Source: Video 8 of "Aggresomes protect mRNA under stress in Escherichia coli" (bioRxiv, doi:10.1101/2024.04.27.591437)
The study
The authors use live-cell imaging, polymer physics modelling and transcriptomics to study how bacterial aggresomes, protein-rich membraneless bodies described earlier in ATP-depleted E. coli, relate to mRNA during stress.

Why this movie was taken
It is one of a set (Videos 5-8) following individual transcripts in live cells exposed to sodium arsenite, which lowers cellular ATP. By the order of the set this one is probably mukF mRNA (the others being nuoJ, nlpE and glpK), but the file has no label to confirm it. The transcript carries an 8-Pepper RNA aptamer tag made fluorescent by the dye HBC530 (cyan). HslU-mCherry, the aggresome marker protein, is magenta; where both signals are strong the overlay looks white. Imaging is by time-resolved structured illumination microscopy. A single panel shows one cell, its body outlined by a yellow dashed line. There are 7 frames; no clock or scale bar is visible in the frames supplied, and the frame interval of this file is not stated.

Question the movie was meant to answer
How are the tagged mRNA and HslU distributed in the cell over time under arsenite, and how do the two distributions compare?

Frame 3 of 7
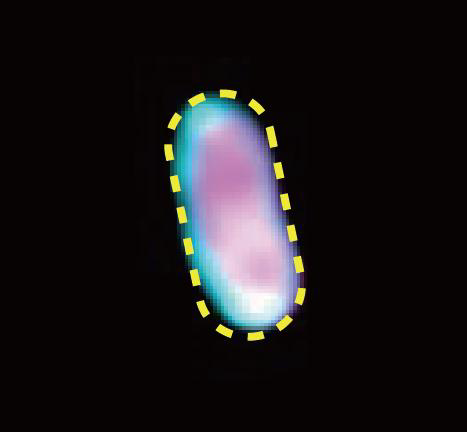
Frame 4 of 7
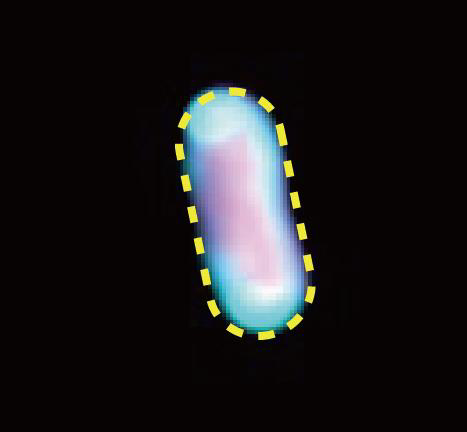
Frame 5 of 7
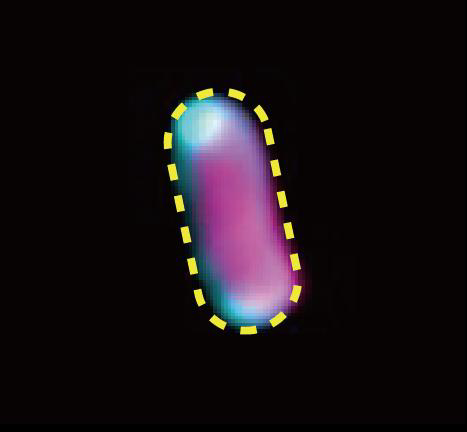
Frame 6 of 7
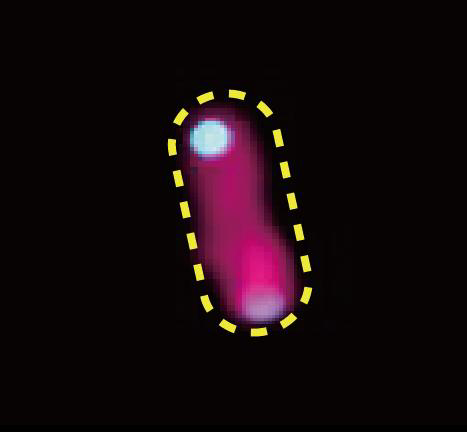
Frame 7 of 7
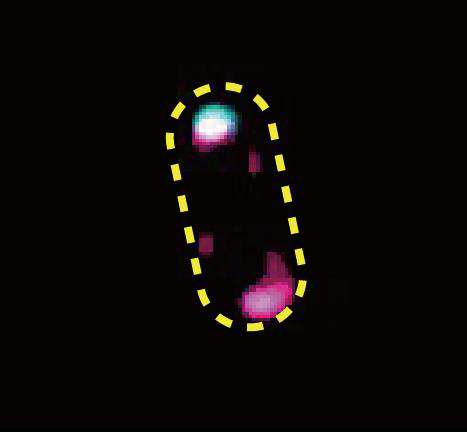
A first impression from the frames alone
The transcript becomes confined before the aggresome marker does. Seen: RNA clears from most of the cell body in frame 5 and is almost only in foci by frame 6, while HslU is still widely dispersed. HslU becomes confined only in frame 7. A transcript passively recruited into mature, HslU-marked aggresomes would be expected to follow the marker. Inference: RNA may help seed the body, an HslU-poor precursor built from other proteins may take up RNA first, or dispersed RNA may simply be degraded or lose dye sooner, leaving the protected fraction visible. The earlier notes say Video 5 shows the same order.

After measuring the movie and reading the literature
Messenger RNA gathers before the marker, sometimes
In this one arsenite-treated E. coli cell the tagged transcript is confined to spots at the cell ends while the marker protein HslU still fills the cell; full clearing comes RNA-first in 3 of 4 such cells and together in the fourth, but by an earlier, half-cleared criterion only 2 of 4 agree and one is reversed, and nothing here shows that RNA starts the bodies.

When E. coli runs short of ATP, proteins and selected mRNAs collect in aggresomes, usually marked by HslU. One might expect an mRNA to gather where HslU already has. In this cell the transcript gathers first. At frame 6 it is a bright spot at one pole and a faint one at the other: mid-cell RNA is 0.02 of its maximum, HslU 0.44. One frame later HslU is at 0.02. Raw profiles agree. Fig. 2d prints the channels separately, names the RNA mukF and dates the frames in 10-min steps: at 50 min pole A has an RNA focus and no HslU focus. At pole B HslU is already brightening.

How far does it hold? One cell was filmed per transcript. Judged by full clearing of mid-cell, RNA is first in 3 of 4 cells (Videos 5, 6, 8) and tied in Video 7. Judged by half clearing, RNA is first in 2 of 4, Video 6 is unclear, and in Video 7 HslU polarises first, at 0.24 and 0.09 while RNA stays above 0.5. FISH at 30 min shows both focal for all four transcripts in the example cells, mukF included, although in this movie neither is focal at 30 min. Two control movies show RNA dispersed but carry no HslU.

What is untested is the cause. Clearing first is not seeding: two molecules entering one droplet can leave the cytosol at different times if one partitions more strongly, and cytosolic RNA also fragments. I favour this at about 55%. Enrichment ratios read by eye fit the half-clearing order but not nlpE under full clearing. Display scaling cannot be set aside: RNA is at the colour ceiling in every frame, so total RNA is unmeasurable. The tagged mRNA is plasmid-induced.

Seeding is not excluded. The Fig. 1 title says aggresomes require mRNA, and doxorubicin lowers RNA foci from 93% to 38% of cells, with HslU dispersed in the cell shown. But doxorubicin is not RNA-specific, hexanediol acts similarly, and no figure I opened removes RNA before stress. No second aggresome protein was filmed, so an HslU-poor precursor also stands.

The authors print these images and plot RNA-focus frequency, without an HslU curve or, in the passages I read, any comment on order. A review treats HslU as an early entrant that helps nucleate condensates. Verdict: a real one-frame sequence in this cell, already visible in Fig. 2, criterion-dependent across four cells, cause unresolved. What remains is a caution that HslU may not mark the first RNA-containing stage for every transcript.

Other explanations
1. RNA helps seed the body (about 12%). For: Fig. 1 is titled "Aggresome formation requires mRNA"; with doxorubicin both RNA and HslU look dispersed in the one cell shown, and RNA foci fall from 93% to 38% of cells (Fig. 6k,l). Against: HslU polarises first in Video 7; hexanediol does the same (54%), doxorubicin is not RNA-specific; being required is not being first; rifaximin leaves foci in 97.2% of cells, though old RNA was not removed. Test needed (RNA depletion before stress): not in the paper's figures that I opened.
2. RNA enters an HslU-poor precursor (about 15%). For: RNA and HslU are offset inside bodies in Videos 5-7; Fig. 6a at 0 min has an RNA focus at a pole with little visible HslU (one cell). Against: channel misregistration could give an offset; in Fig. 1g-j both are focal. Test needed (second aggresome protein): not available.
3. Display scaling, decay or dye loss is the main cause (about 18%). For: RNA at the ceiling in every frame, black gaps between foci, no unscaled data. Against: HslU is broad in its own panel at 50 min with no pole-A focus. A faint pre-existing RNA cap made visible by rescaling is not excluded. Test needed (unscaled intensities): cannot be run on these files.
4. Nucleoid exclusion may explain early peripheral and polar RNA, not the compact spot in frame 6; not weighted.

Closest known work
NEAREST, opened in parts: 10.1101/2024.04.27.591437 (source preprint). Same cell, order visible in Fig. 2 but not measured or discussed in what I read. Left as new: only the two-criterion measurement across 4 cells.
PMC13386906 (opened, keyword passages): 2026 aggresome review. Calls HslU an early responder whose early entry helps nucleate condensates, and says RNA's role in nucleation is open. Differs: no timed RNA/HslU comparison in the passages read. Videos 5 and 8 sit awkwardly with an HslU-first view; Video 7 fits.
PMC13753797 (opened, keyword passages): Brucella RNase E bodies that need RNA to condense. Same: RNA-dependent bacterial condensate. Differs: RNase E scaffold, mainly decay, no RNA-first timing in the passages read.
PMC11839049 (search abstract only): E. coli HP-bodies of polyphosphate and Hfq under nitrogen starvation; different stress and scaffold.
PMC8782181 (search abstract only): proposes pre-existing heavy complexes as seeds for P-bodies and stress granules; a related precursor idea.

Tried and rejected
- RNA-first as a general rule: not kept. Full clearing 3 of 4 with 1 tie, half clearing 2 of 4 with 1 reversed.
- My own earlier wording that Video 7 is simply reversed: narrowed. HslU polarises first, but both finish clearing in the same frame.
- Unmixing error as the cause in the main movie: rejected by raw profiles and separate-channel Fig. 2d.
- Total-intensity test of redistribution versus decay: not possible, RNA is at the display ceiling in every frame.
- HslU enrichment under the frame-6 RNA spot from merged colour (red about 195 in, about 155 beside): not separable from red in the cyan display colour.
- Prediction that a passive recruit must follow the marker: not valid, since unequal partitioning can make a recruit look confined first (inference).
- Extended Data Fig. 7 as general support for RNA being tighter than HslU: not used; its treated cells show dispersed signal in both channels and some panels swap colours.

